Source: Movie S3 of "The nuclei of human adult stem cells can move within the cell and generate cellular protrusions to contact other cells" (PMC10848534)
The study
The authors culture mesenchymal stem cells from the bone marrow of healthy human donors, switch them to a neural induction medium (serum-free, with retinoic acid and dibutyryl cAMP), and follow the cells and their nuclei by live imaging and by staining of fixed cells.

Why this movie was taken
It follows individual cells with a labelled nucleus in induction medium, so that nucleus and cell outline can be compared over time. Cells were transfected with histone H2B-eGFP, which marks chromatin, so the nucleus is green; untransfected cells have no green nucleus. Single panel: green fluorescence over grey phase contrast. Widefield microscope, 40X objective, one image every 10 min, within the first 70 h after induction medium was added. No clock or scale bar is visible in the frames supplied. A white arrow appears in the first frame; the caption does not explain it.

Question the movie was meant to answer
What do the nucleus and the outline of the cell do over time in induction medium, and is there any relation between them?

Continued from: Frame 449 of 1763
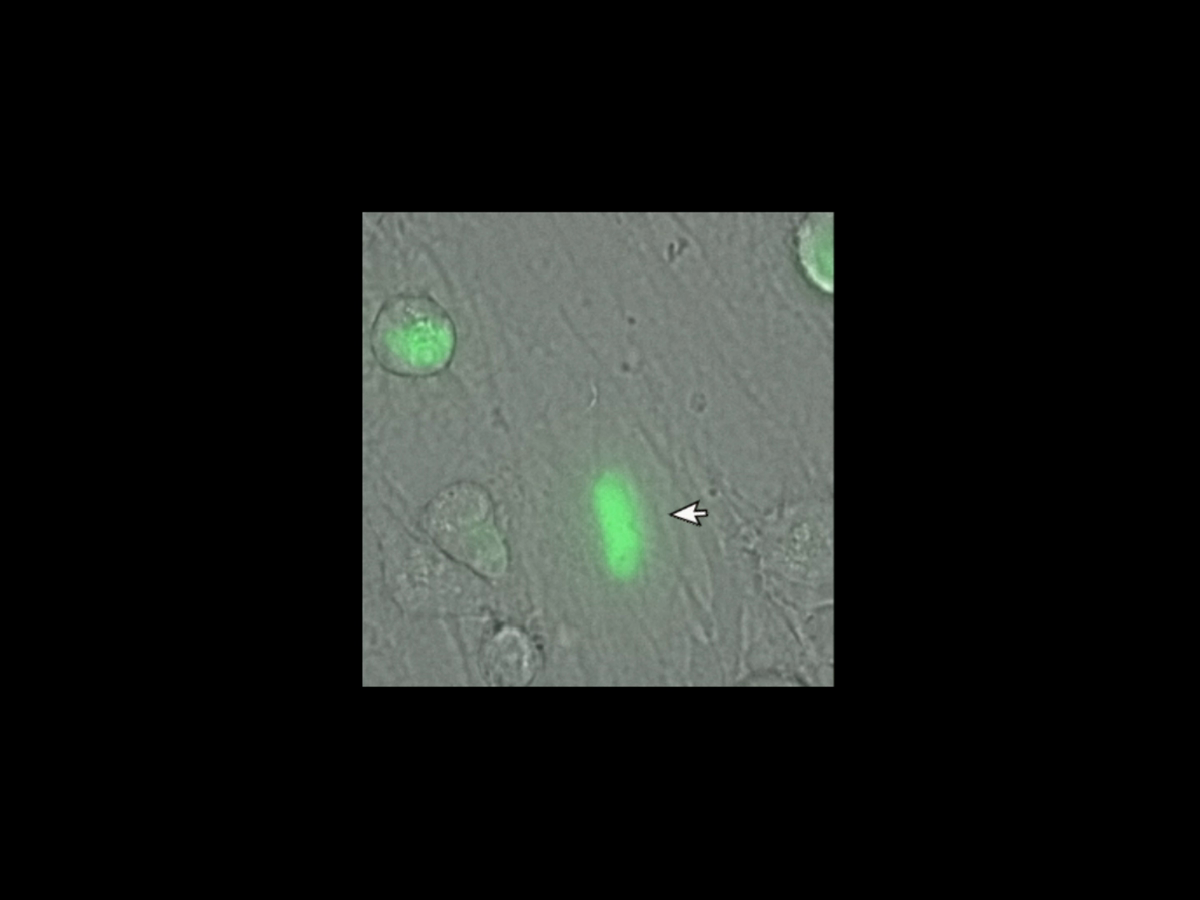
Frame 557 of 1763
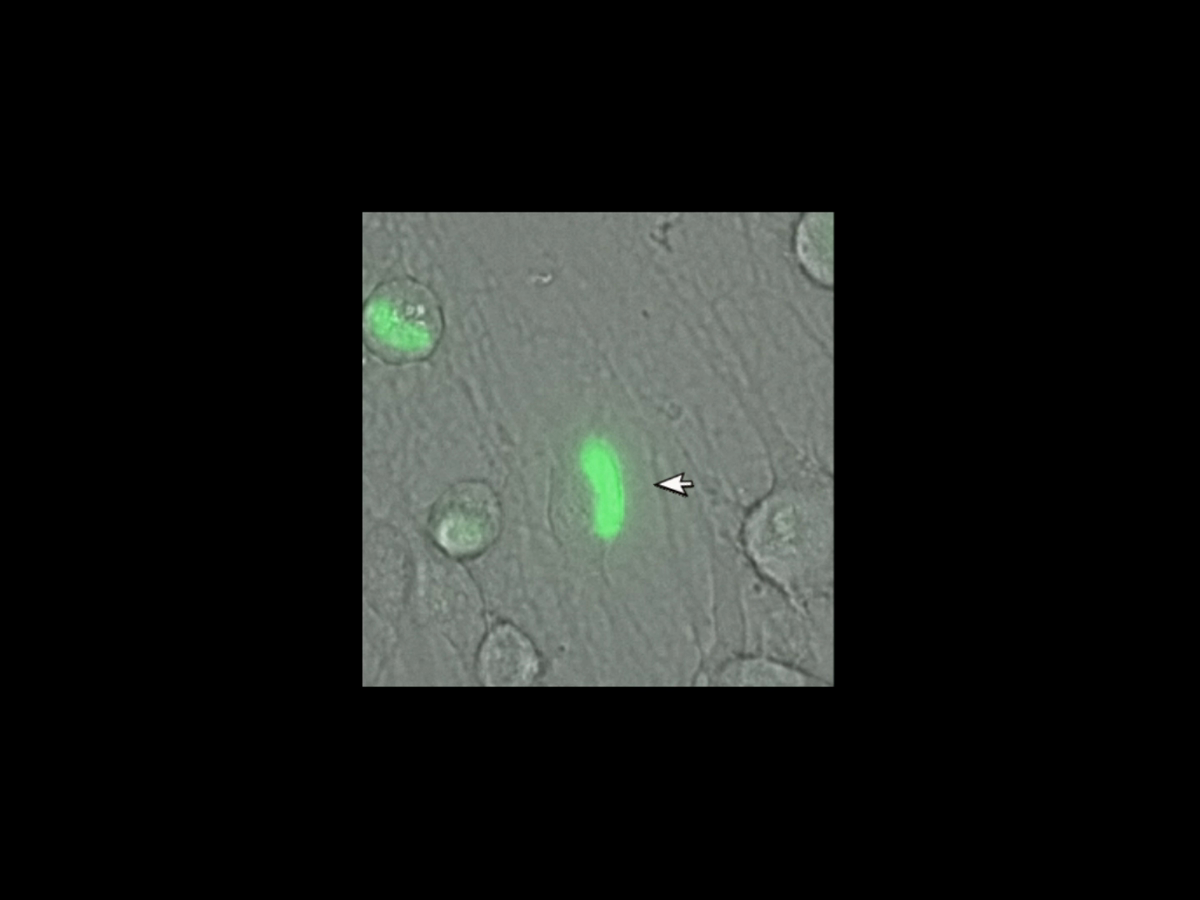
The arrowed cell is now breaking step: its strong H2B-eGFP nucleus, a straight ellipse until now, narrows around mid-interval and bends into a bean. Granular cytoplasm gathers on the concave side, and late on a curved border appears beyond it. A fine line, perhaps a membrane edge or fold, hugs the convex side. The cell is probably starting to retract sideways, with cytoplasm or cytoskeleton indenting a pliable nucleus. The nucleus then moves along the axis while nearby cells stay in place, so stage drift is not the cause.

The weakly labelled cell stays pear-shaped for most of the interval. Then, in less than an hour at the end, its nucleus-bearing end swings sideways and the body rounds abruptly, as expected if a last adhesion let go; its nucleus is now inside a single round body. The unlabelled cells to the right and at the lower edge also gain firmer, convex borders.

In the already round cell, the nucleus cups a cluster of refractile granules, then straightens into an oblique band. A border that stays round again does not dictate nuclear shape.

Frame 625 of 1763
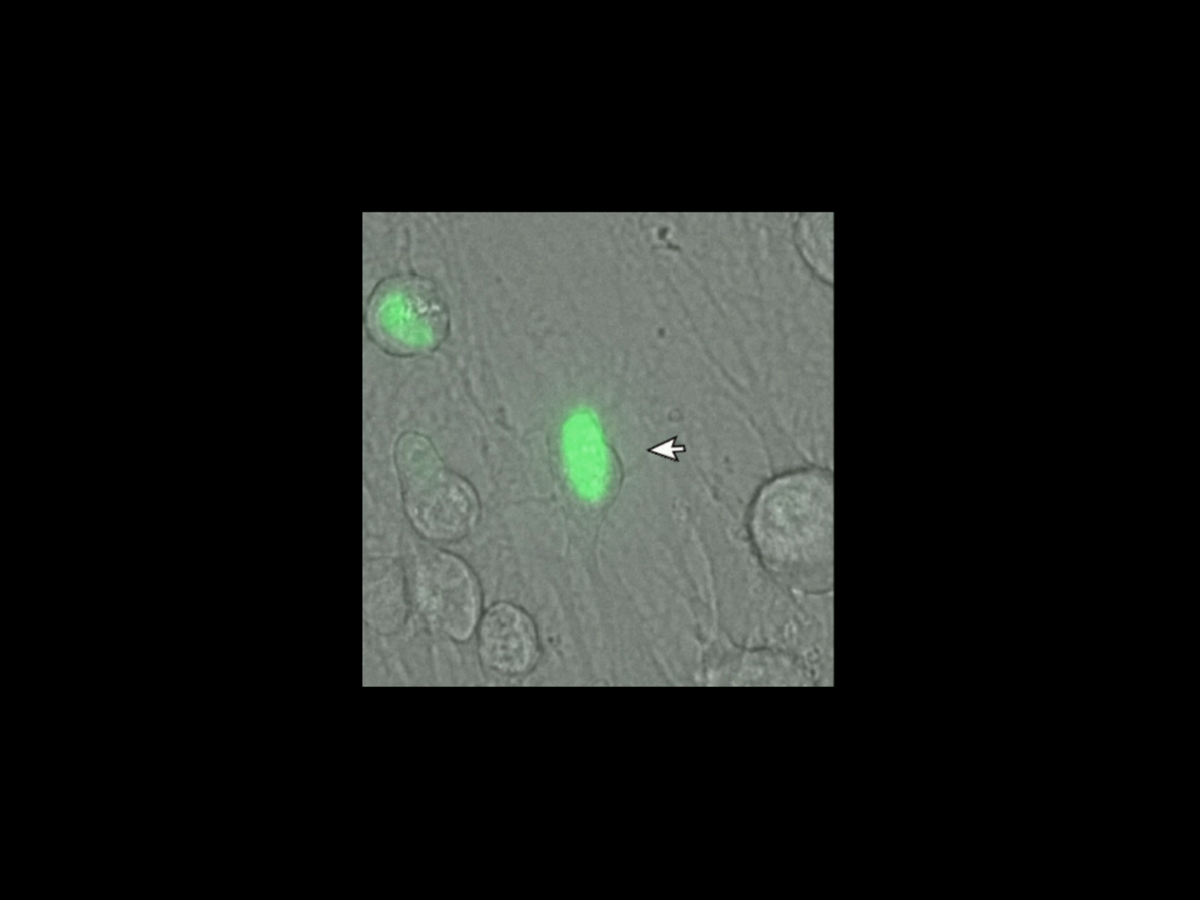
The arrowed cell is now pulling in its sides, which supports the earlier guess of lateral retraction. Its two borders become traceable on either side of the nucleus and converge into a tapered tail, probably a narrowing process or retraction fibres left on attached sites, so this is not yet evidence of a growing neurite. The nucleus moves along the axis and straightens early, then slows as it becomes a shorter, broader oval with mottled H2B-eGFP. It probably relaxes as axial tension falls and the lateral indentation eases. By the end, one border bulges away from it, opening a cytoplasmic gap.

The weakly labelled cell regains two lobes within about half an hour, but its nucleus now fills a smaller lobe on the opposite side of the body. The swing that began just before it rounded has therefore carried the nucleus across the cell in about an hour. Either the nucleus travelled inside the rounded body and pushed out a new lobe, or the loosened body rolled; the movie does not separate these.

The large unlabelled cell on the arrowed cell's other side loses its angular corners early and stays nearly round. In the first round cell, the nuclear band bends around the granules, then compacts into a half-oval, while the border stays circular.

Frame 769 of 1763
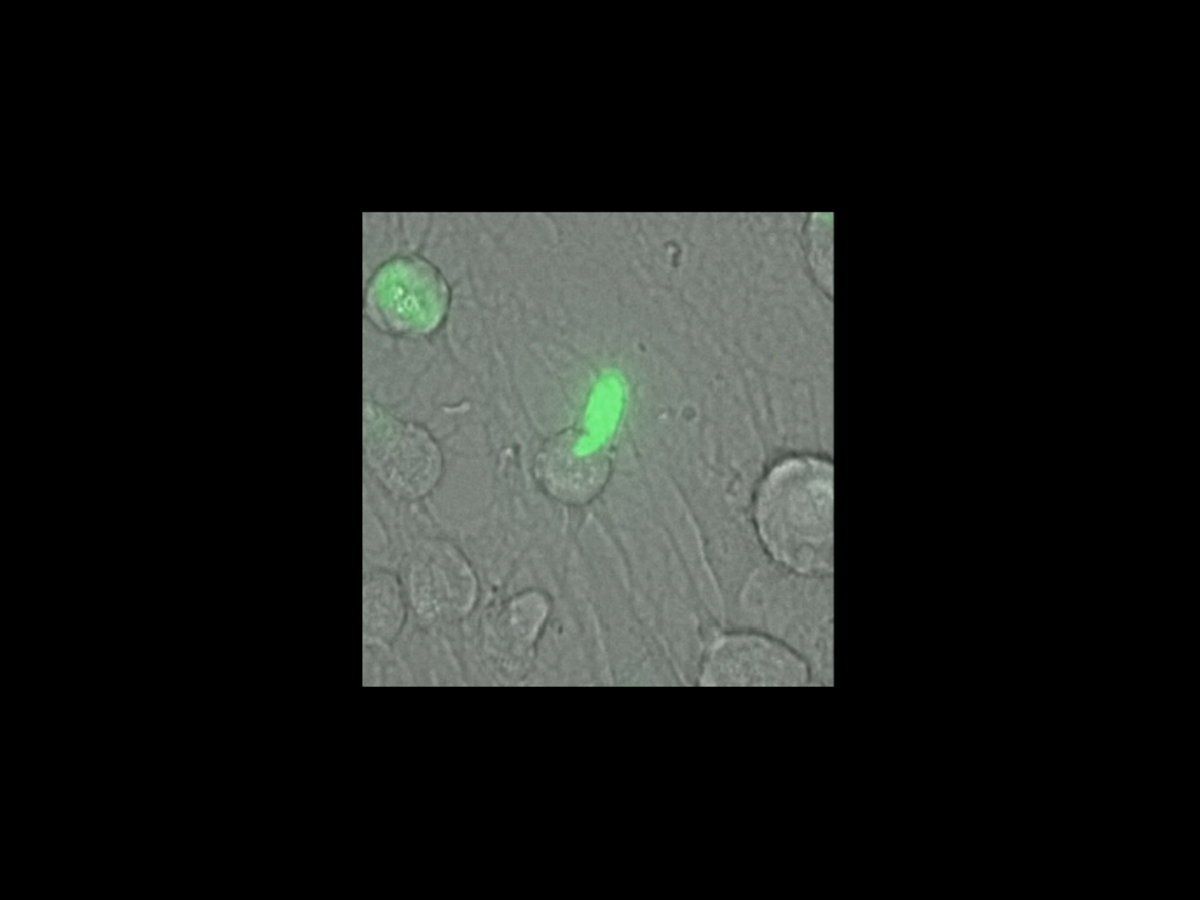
The arrowed cell now rounds its cytoplasm while pushing its nucleus into a separate, narrow lobe, so the two compact apart. The nucleus stays a broad oval at first. By mid-interval it bends around a bulging granular body, then tapers into a thin end hooked into that body while the rest moves outward along the cell axis. Its earlier relaxation was therefore temporary. The cortex probably contracts around the cytoplasm and squeezes the nucleus through a neck, with a pliable lamina yielding; pulling by the cytoskeleton could contribute. The nucleus is probably still enclosed by close-fitting membrane, and nothing shows it being expelled. Fine strands at the opposite end look more like retraction fibres than growing neurites.

In the first round cell, the nucleus spreads around and across the granules until it fills much of the still-circular outline. The weakly labelled cell smooths its cleft, with its nucleus still at one end. A small unlabelled cell below loses its oval form and becomes irregular and lobed, so rounding is reversible here too.

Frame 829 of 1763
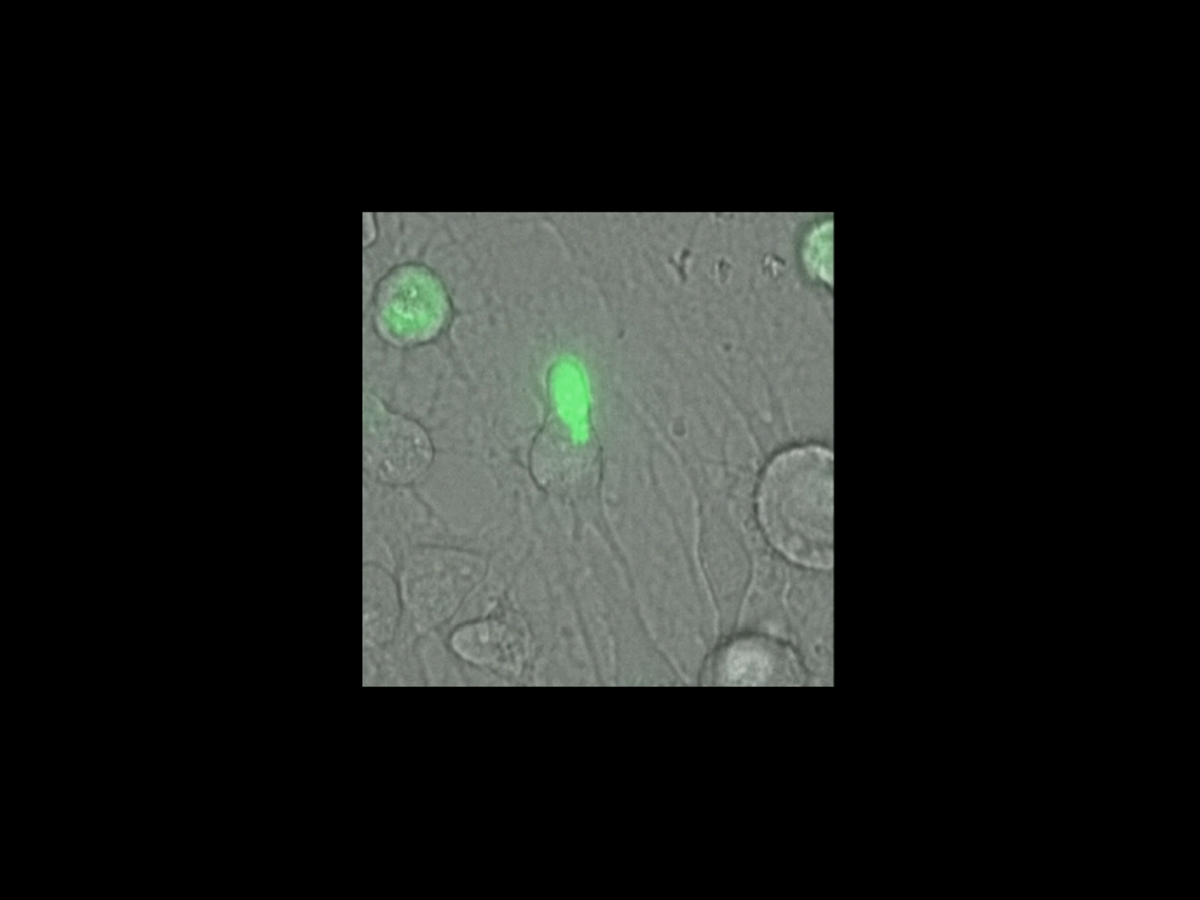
The arrowed cell holds its compact two-part form, while its nucleus swings and pinches at the neck. The H2B-eGFP nucleus pivots quickly at first, its hook straightening, then settles; by mid-interval its inner end has become a small knob behind a constriction, which persists. A border now runs around the outer lobe into the granular body, supporting my guess that membrane still encloses the nucleus. The cortex at the neck probably squeezes a pliable lamina, although inward pulling could also shape the knob. This is not division: there is no second nucleus or condensed chromosomes.

Two unlabelled cells at the lower side show that compaction is not one-way. The oval one spreads early into a low-contrast polygon and stays so, probably re-adhering; the irregular one rounds by mid-interval, then tapers. At the edge, the domed cell pushes out a second lobe, then draws it back.

In the first round cell, the nucleus rearranges around the granules under a circular border, again uncoupling the two shapes.

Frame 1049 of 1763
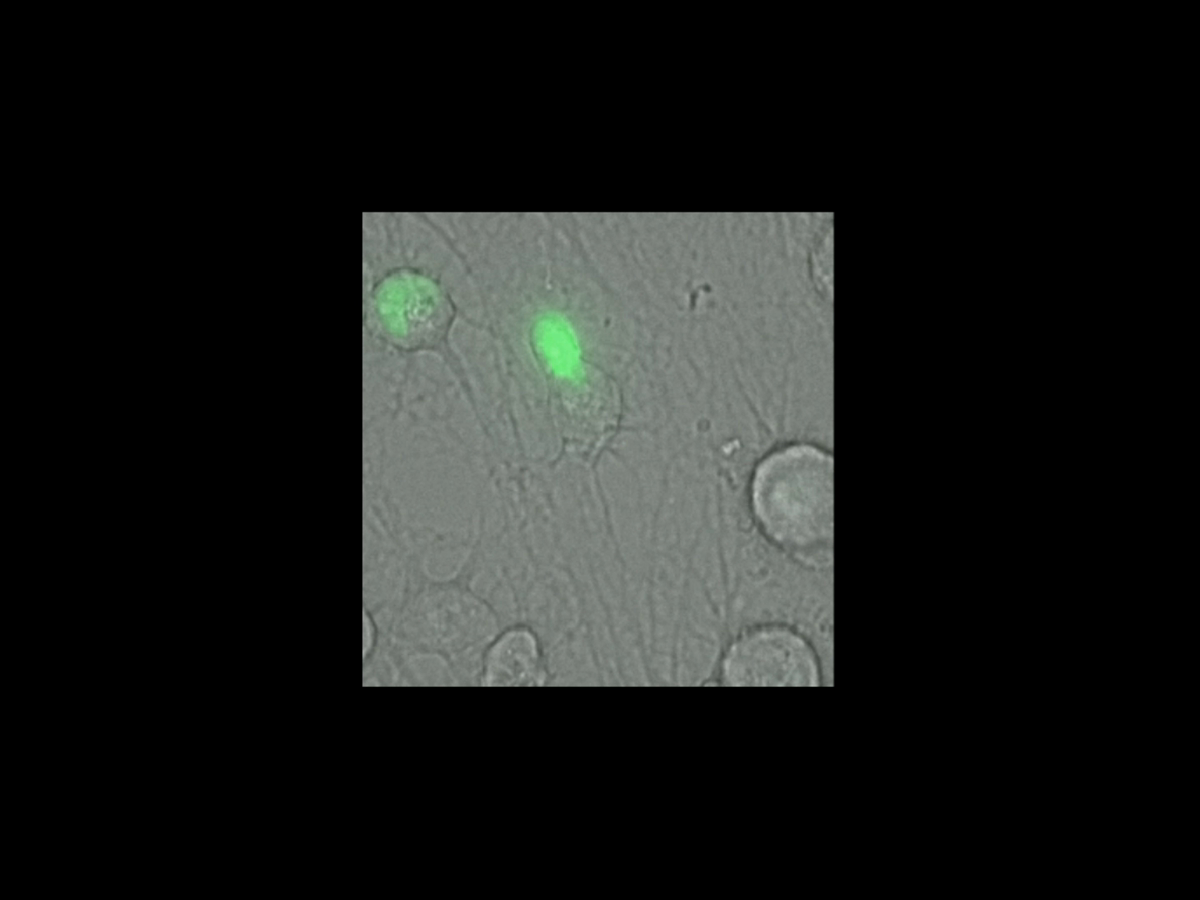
The arrowed cell's nucleus recovers from its pinch. The H2B-eGFP knob merges into a smooth taper early, and by mid-interval the nucleus is a shorter oval with a blunt inner end, still outside the granular body. Constriction at the neck has probably eased, letting an elastic lamina recoil. The whole cell also advances, nucleus first, relative to the steadier round cell. By the end its cytoplasm broadens and carries short spikes and a thin trailing strand, perhaps filopodia or retraction fibres.

In the round cell, nucleus and granules turn together: the chromatin becomes a crescent cupping the granules, travels through more than half a turn around the cell, fastest in the first half, then broadens. Fine strands at a corner of the border hold their place throughout. The contents therefore probably rotate inside an anchored cell, rather than the whole cell rolling. The strands look like retraction fibres still fixed to the substrate and do not establish neurite growth.

The weakly labelled cell lets go. It narrows into a refractile, angular body, blurs out of focus and leaves the field in under two hours, so compaction can end in detachment. The unlabelled polygonal cell compacts, then flattens again, while the two-lobed one near the opposite edge becomes a single dome.

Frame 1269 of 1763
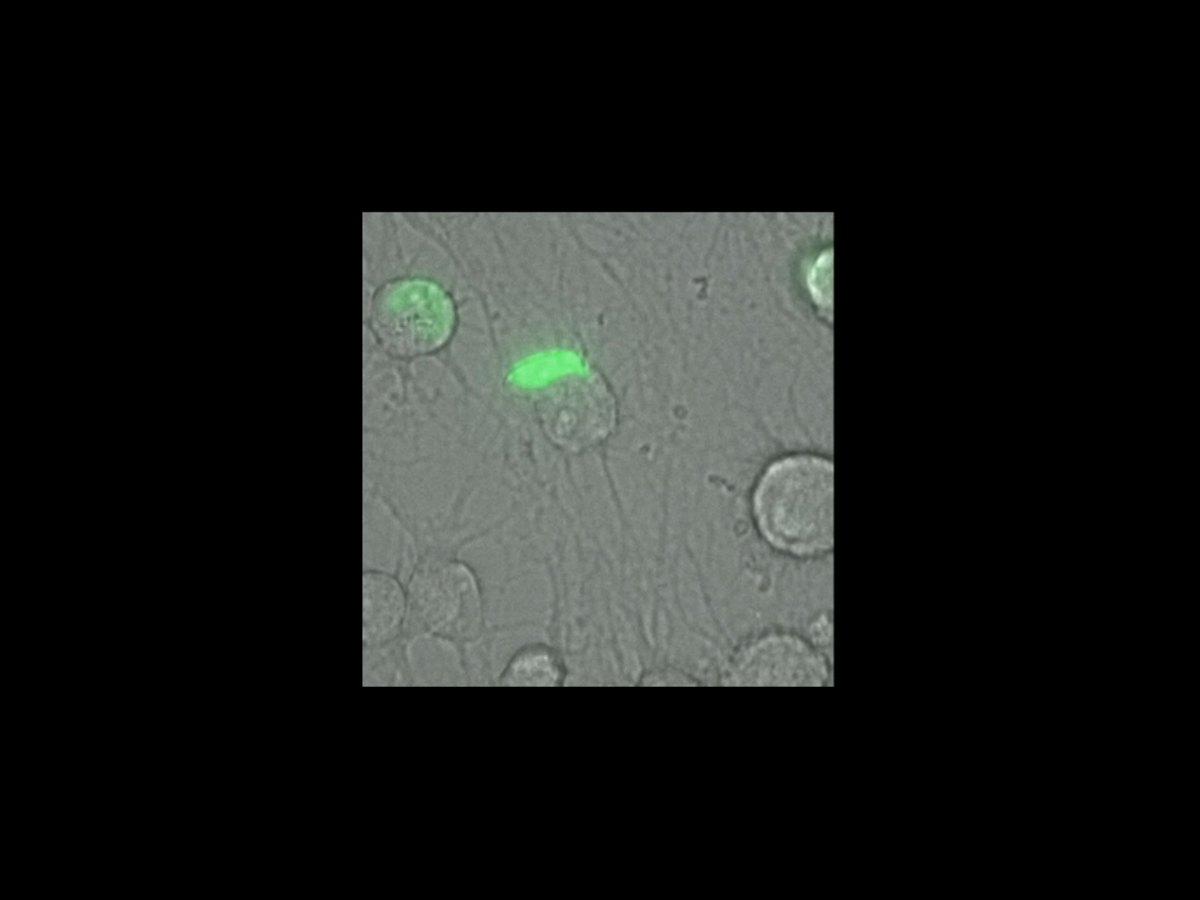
The arrowed cell keeps its nucleus outside the granular body, but swings it from along the cell axis to across it. The H2B-eGFP nucleus first shortens, then tilts back and forth; only late does it stretch into a bean whose hollow side caps the cytoplasm. Its elastic recovery was therefore temporary. The rounded cytoplasm probably indents a pliable lamina, perhaps helped by cytoskeletal pulling, and no chromosomes condense. Early on, a detached labelled cell drifts past and touches the nuclear lobe in a single image, with no visible effect. The cytoplasm turns boxy, then ragged with short spikes, and ends smooth and round, so those spikes were not lasting neurites.

In the first round cell, the rotation continues more slowly: the crescent moves on by roughly 80° while the granules travel to the opposite lower flank. The fine strands stay anchored at the same part of the border, which again favours turning inside a fixed cell over rolling of the cell.

The unlabelled polygonal cell spreads thinly, becomes angular with fine radiating strands by the second half, then contracts into a dome. The strands appear as it retracts, so retraction fibres are likelier than neurite outgrowth.

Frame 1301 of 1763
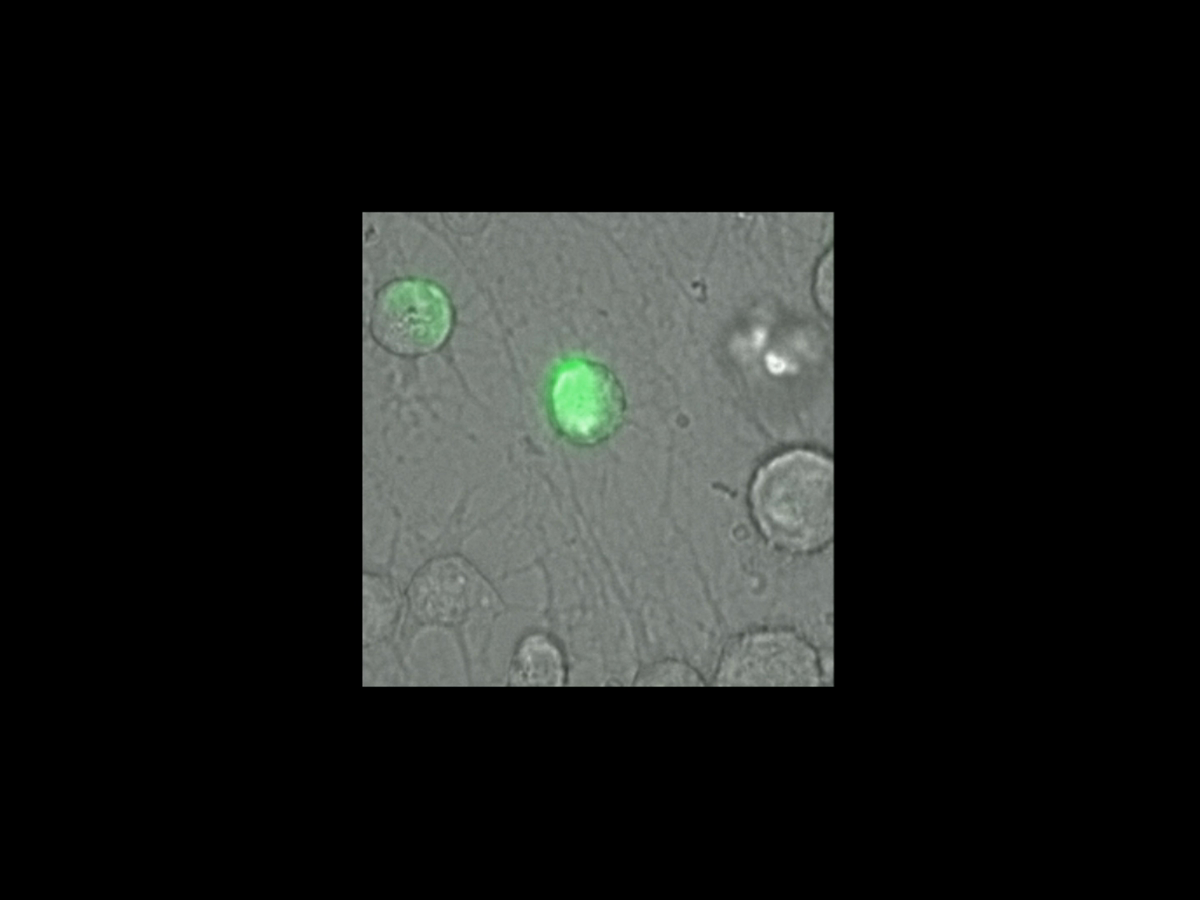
The arrowed cell gives up its two-part form and becomes one compact, near-round body, now resembling the first round cell. Its H2B-eGFP nucleus first pivots around the cytoplasm until it lies along one flank, shortening and thickening as it cups that side. Then, within about 20 min late in the interval, it fills most of a smaller, smoother outline and leaves only a crescent of cytoplasm. The last attachments probably let go, so cortical tension rounds the cell and draws the nuclear lobe in. Rolling of the body could also turn a cap-shaped nucleus face-on and make it look broader; blurred H2B-eGFP at the border shows that part of it lies out of focus. Drifting debris passes in one image only, after the rounding has begun, so it is unlikely to be the cause. Mottled chromatin without condensed chromosomes still argues against mitosis.

The first round cell changes little: its chromatin still wraps the granules, which shift inward. The unlabelled dome becomes conical with a pointed corner, probably re-adhering, while the small lower cell lengthens into an oval.

